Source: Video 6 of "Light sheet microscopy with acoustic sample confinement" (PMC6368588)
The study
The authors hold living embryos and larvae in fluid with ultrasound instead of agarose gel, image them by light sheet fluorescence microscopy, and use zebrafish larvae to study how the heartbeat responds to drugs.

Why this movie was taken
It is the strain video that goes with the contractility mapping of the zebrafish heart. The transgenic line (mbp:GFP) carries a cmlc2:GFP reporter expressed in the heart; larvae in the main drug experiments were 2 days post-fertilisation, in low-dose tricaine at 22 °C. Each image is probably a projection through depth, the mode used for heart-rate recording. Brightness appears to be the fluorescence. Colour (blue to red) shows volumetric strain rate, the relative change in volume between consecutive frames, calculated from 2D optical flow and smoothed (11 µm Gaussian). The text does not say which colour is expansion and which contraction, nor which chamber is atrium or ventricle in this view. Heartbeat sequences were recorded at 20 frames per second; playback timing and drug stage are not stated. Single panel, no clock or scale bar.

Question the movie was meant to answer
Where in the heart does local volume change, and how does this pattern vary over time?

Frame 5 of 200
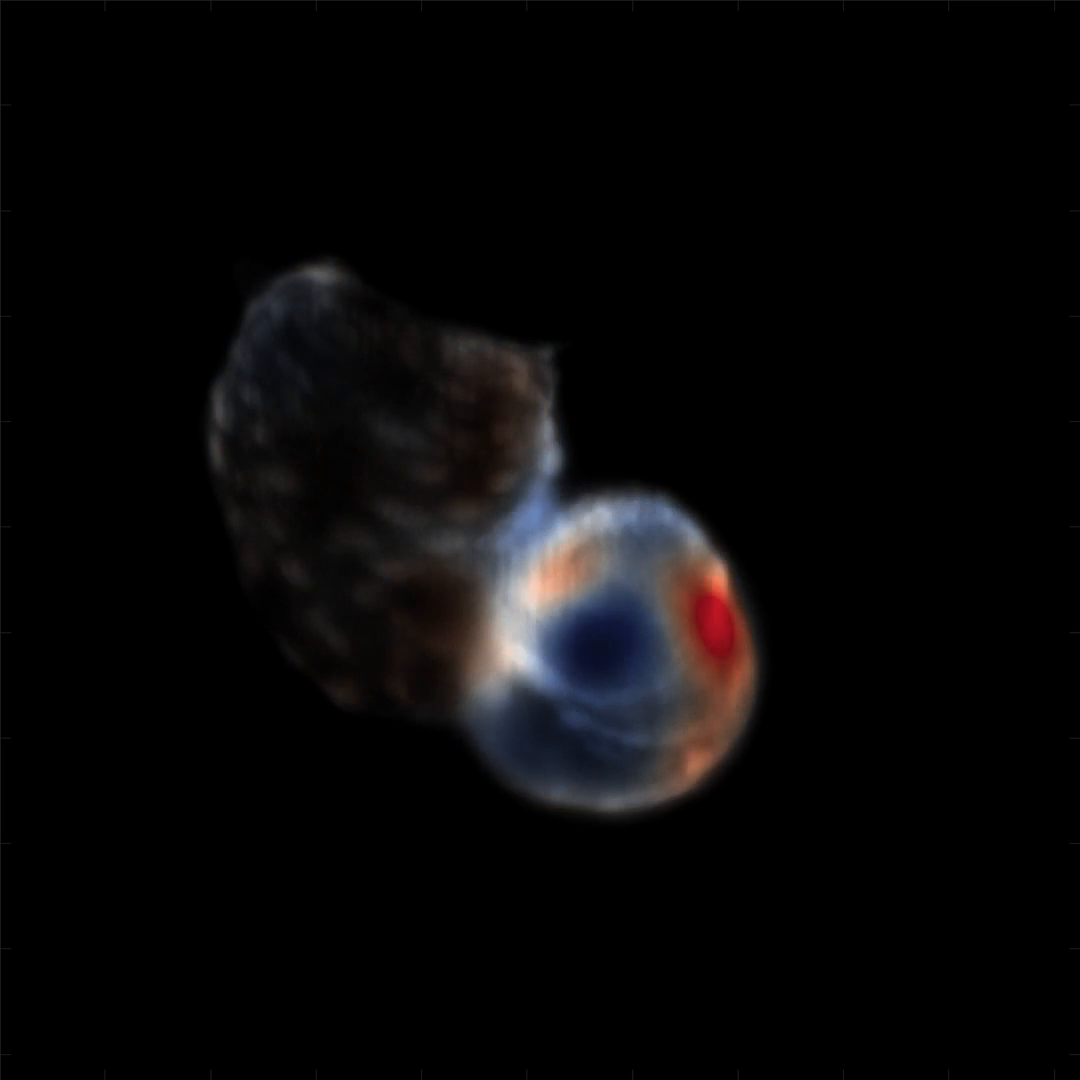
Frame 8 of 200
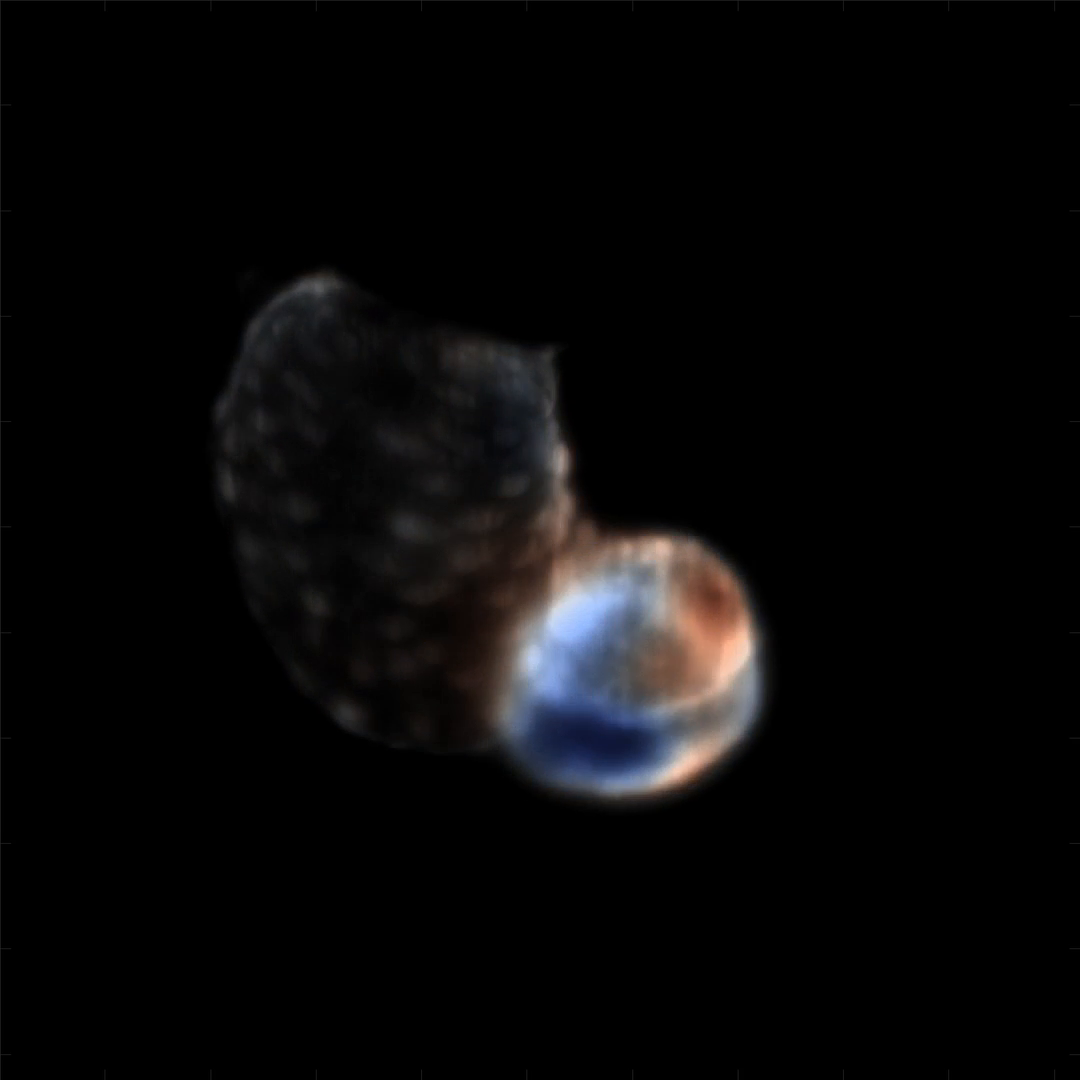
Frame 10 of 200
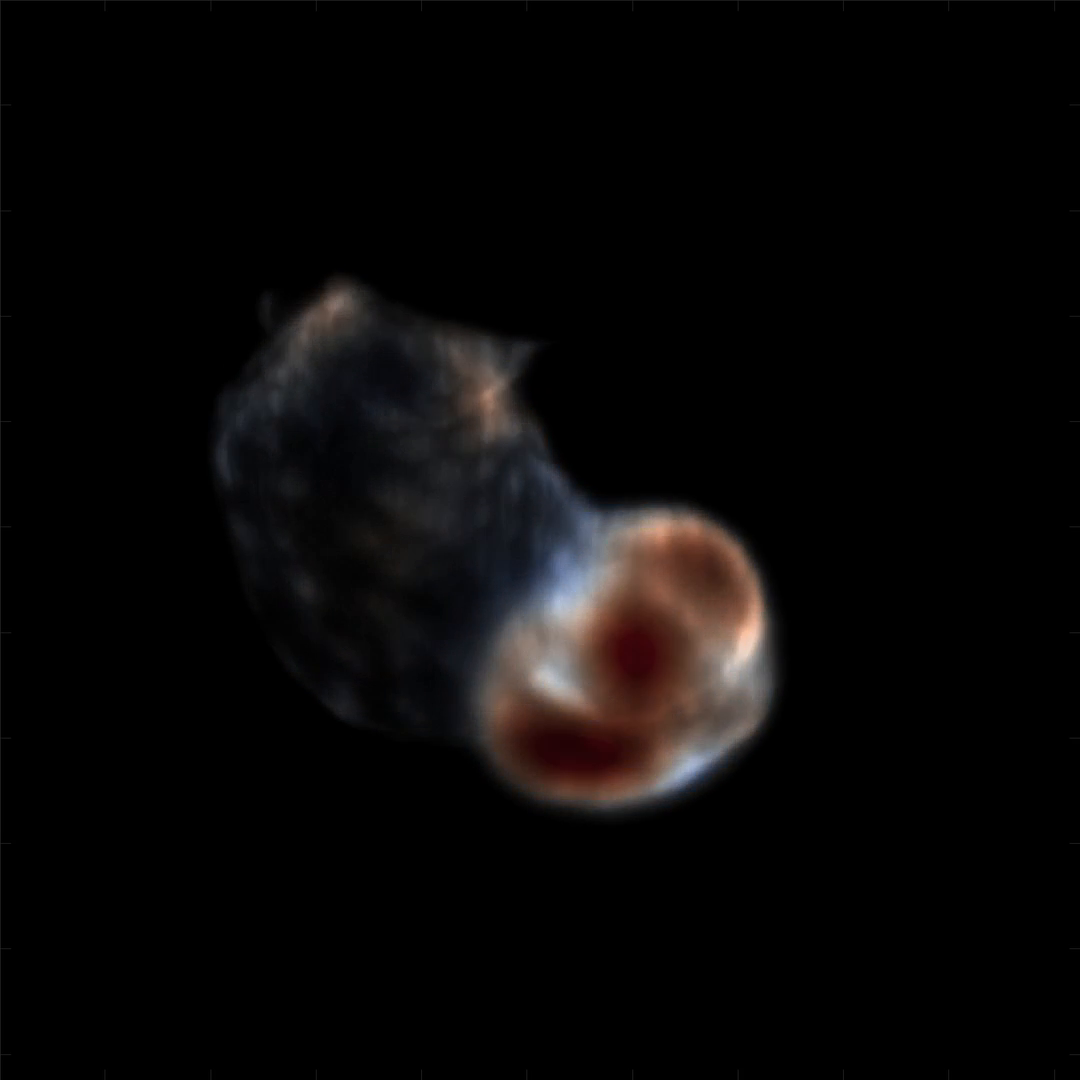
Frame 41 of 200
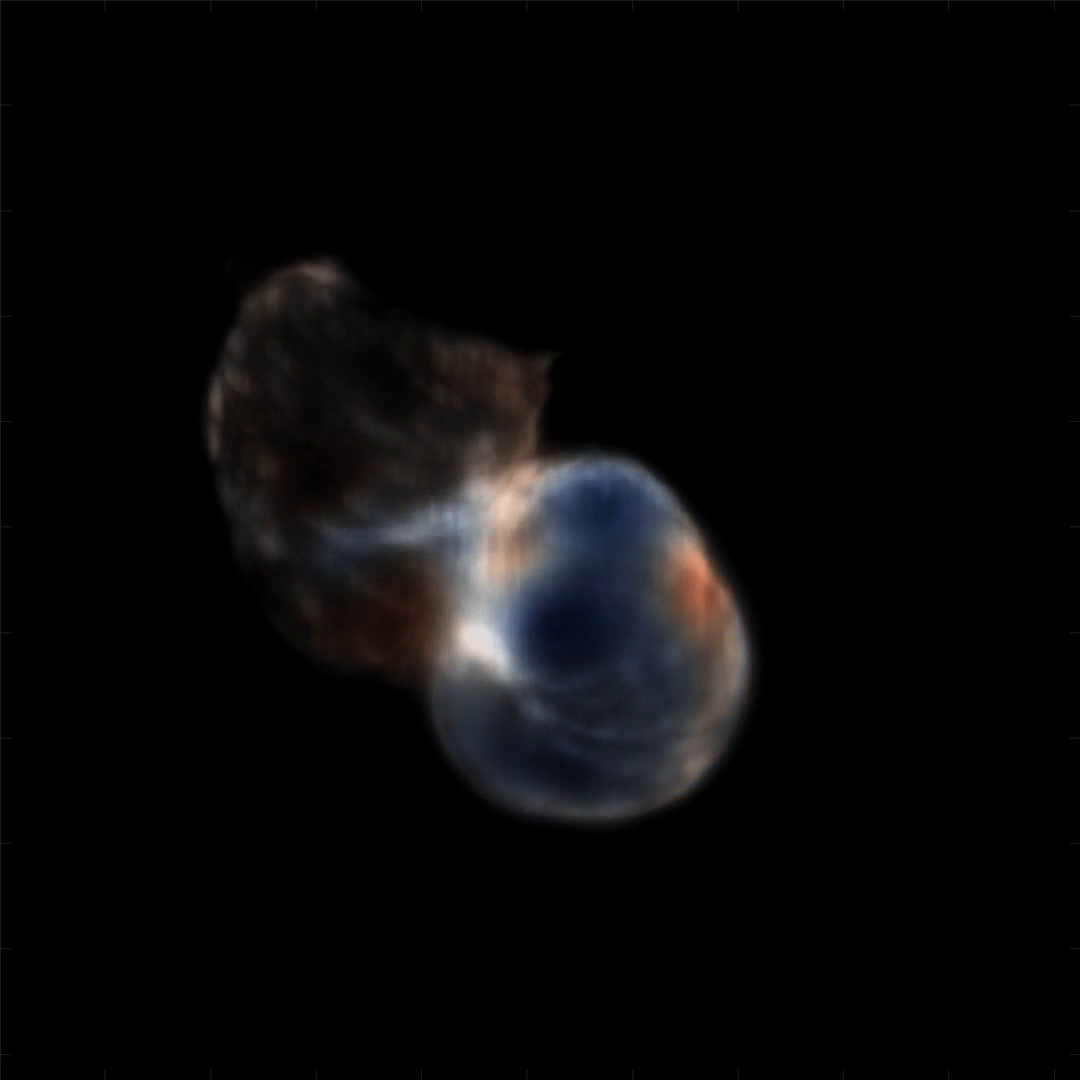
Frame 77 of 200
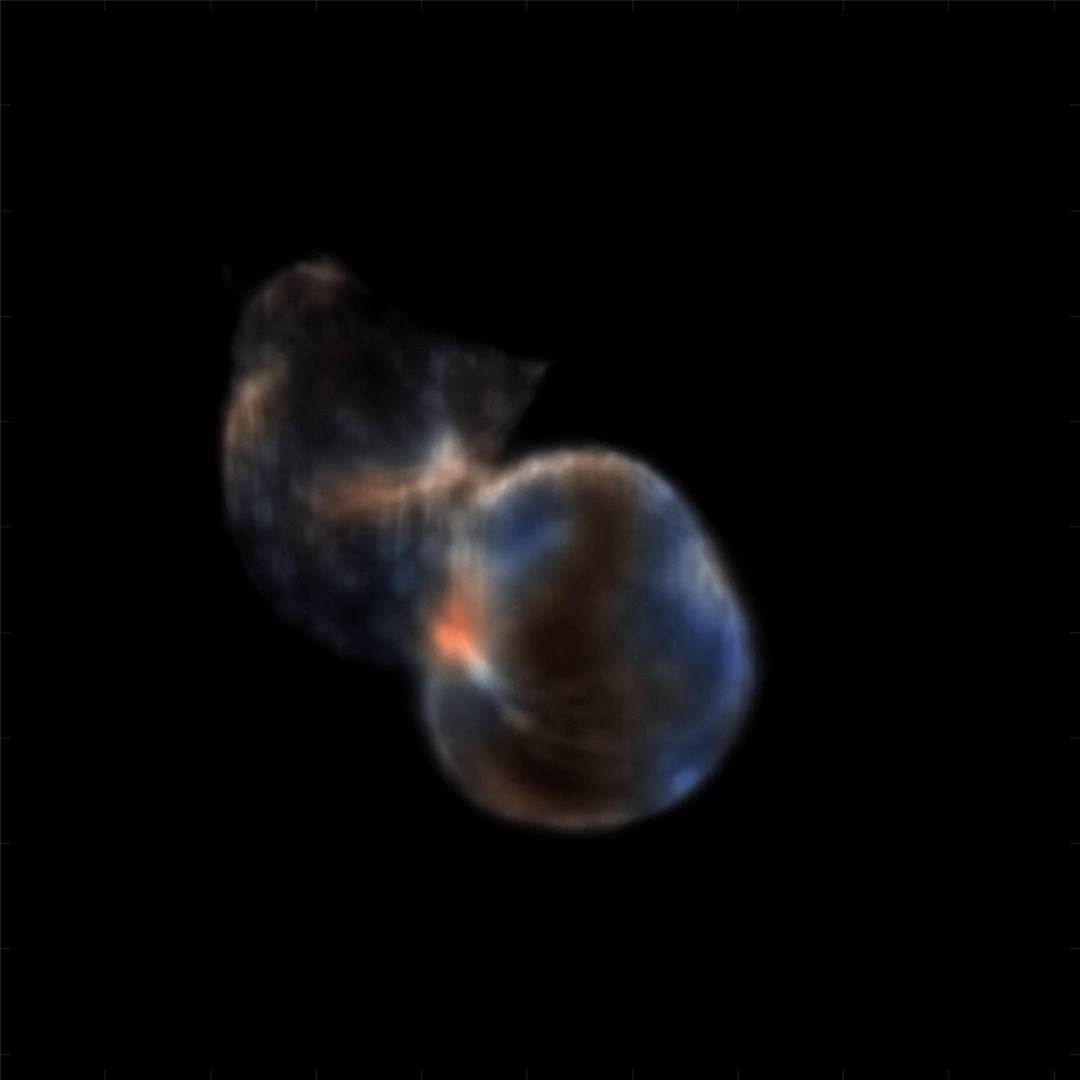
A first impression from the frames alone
A mechanical wave may cross the ventricle from one shoulder to the opposite pole in both contraction and relaxation. Seen: at systolic onset (41, 69) the shoulder and middle carry the strongest contraction sign while the opposite pole is weak. In mid-systole (6, 35, 63) the pole joins. By frame 8 the pole is strongest, while the middle and outer shoulder are reversing. At 18, and weakly at 74, the pole still contracts amid relaxing wall. Inference: the region that contracts first also relaxes first, and the pole lags by about one to two frames. This spatial order is not in the notes, which describe only a canal-side lag. It could reflect conduction direction, regional action-potential duration, or the pole being loaded differently.

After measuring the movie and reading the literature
Fish ventricle relaxes unevenly; contraction wave unproven
In one larval zebrafish, one end of the ventricle stopped contracting slightly after the other in 21 of 21 measured beats, but contraction began nearly together, and the recording cannot tell a true delay in the muscle from the whole chamber shifting along the same line.

Two things come first. The test that would decide the cause, following pieces of wall through the beat, was tried and failed. And there is one fish: Video 5 is the same recording.

What is seen: about 21 regular beats were decoded from colour to strain rate and measured in patches that move with the ventricle. The pole stops contracting after the shoulder in 21 of 21 beats, on average by 50 ms, with the middle between them. It holds for 12 of 12 choices of shoulder and pole patch, and in an independent flow calculation on the same images. So half of the first reader's order is there.

The other half is not. At onset the pole patch is later in 16 of 22 beats and a second pole patch in 21 of 22, but by 8-13 ms on average and never by more than 25 ms. Peak relaxation is not shoulder-first (406 against 376 ms). The maps do not resemble a plane wave. A one-to-two-frame wave in both phases is not supported; a small onset delay is not excluded.

Why does the pole stop last? I simulated a ventricle in which all points shrink in unison. Moved along the real centre path, it shows a 26-27 ms lag with no wave in it, and removing centre motion from the real images leaves 19 ms of 41.5. That suggested an artefact. But dividing the path showed that only its shoulder-pole component matters (21 and 32 ms); the larger lateral sliding gives 5 and -9 ms. A wall that really reverses first at the shoulder would move the fitted centre in that same way. My control therefore cannot separate bodily recoil from regional timing. The lab-frame outline gives a 24 ms lag and the own-centre outline 12 ms.

The local colours also need care: 7 of 7 synchronous simulations show the red 'expanding' lateral wall, and decoded strain does not return to zero over a beat.

The nearest paper opened maps calcium from canal to outflow at 48 hpf (PMC2430899). A reviewer placed the head toward the bottom of the image, so the pole may be the outflow side (inference); a small late phase there would be ordinary. The passages and heart figures read in the source paper show no regional timing. What is left as new is a modest, repeatable end-of-contraction order in one heart, cause untested.

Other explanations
1) Bodily recoil along the shoulder-pole axis, for example pull by the atrium. For: full-path and axial nulls, stabilised drop. Against: the axial path may be the consequence of regional timing. Main contributor: 0.45.

2) True later shortening or longer contraction at the pole, onset nearly together (regional action-potential duration or load). For: 21 of 21 end order, 12 of 12 pairs after stabilisation. Against: 12 ms only in own-centre outline, no material tracking. A true end delay of 10 ms or more: 0.5; it can coexist with 1.

3) A travelling contraction wave from conduction. For: second pole patch later at onset in 21 of 22 beats, mean 12.7 ms, and the nulls bias onset the other way (medians -6 and -15.5 ms), so a true onset lag could be hidden. Against: 0 of 22 onsets exceed 25 ms; plane fit poor. An onset lag of 10-25 ms: 0.35. The one-to-two-frame wave in both phases as first written: 0.05.

4) Depth-scan timing. One axial cycle per exposure with a triangular lens drive; a full symmetric sweep has the same mean time at all depths (inference), but exact timing is not given. 0.1.

5) Display clipping and smoothing. Affects peak times, not zero-crossings; does not explain the end order.

6) Flow artefact in local sign. A red 'expanding' lateral wall in systole appears in 7 of 7 synchronous null runs, so that patch is not evidence of stretch.

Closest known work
Nearest: PMC2430899 (opened at passages). Calcium mapping in zebrafish; at 36-48 hpf activation slows at the atrioventricular canal and at the outflow. Same: stage, and a canal-to-outflow order that would fit later activity at a pole on the outflow side. Differs: calcium with 60 ms isochrones, not mechanical strain; no relaxation order in passages read. Left as new: only a small end-of-contraction order in the mechanical motion of one heart.
PMC5747520 (opened at passages): cell-resolved calcium activation 36-52 hpf in uncoupled hearts; no contraction.
PMC8771564 (opened at passages): calcium and ventricular diameter at 3-5 dpf; no regional timing in passages read.
PMC13312083 (opened at passages): 3D nuclear tracking 4-6 dpf, outer curvature deforms more than inner; amplitude, not timing.
PMC10283270 (opened at passages): 3D cell tracking 3-7 dpf; displacement, not timing order in passages read.
PMC4161048 (search listing only): voltage and calcium in vivo at 1.5-4 dpf; not opened.

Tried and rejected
My first conclusion, that lateral sliding of the heart makes most of the lag, was tested and is withdrawn: lateral hysteresis alone gives 5 and -9 ms. TV-L1 material tracking failed, median closure error 10 px for 25 px excursion; the proposed material test therefore remains undone. Low-smoothness flow did not match the authors' map; the matched flow reaches r=0.76, slope 0.99. Onset lag in the nulls is unstable across regions (-36 to +123 ms in one texture), so onset cannot be corrected by the null. Decoded strain does not close over a beat (middle -0.35, lateral +0.43 per cycle), so it is not material strain. Outline rays at -90° and -110° caught an internal dark area and are not used.

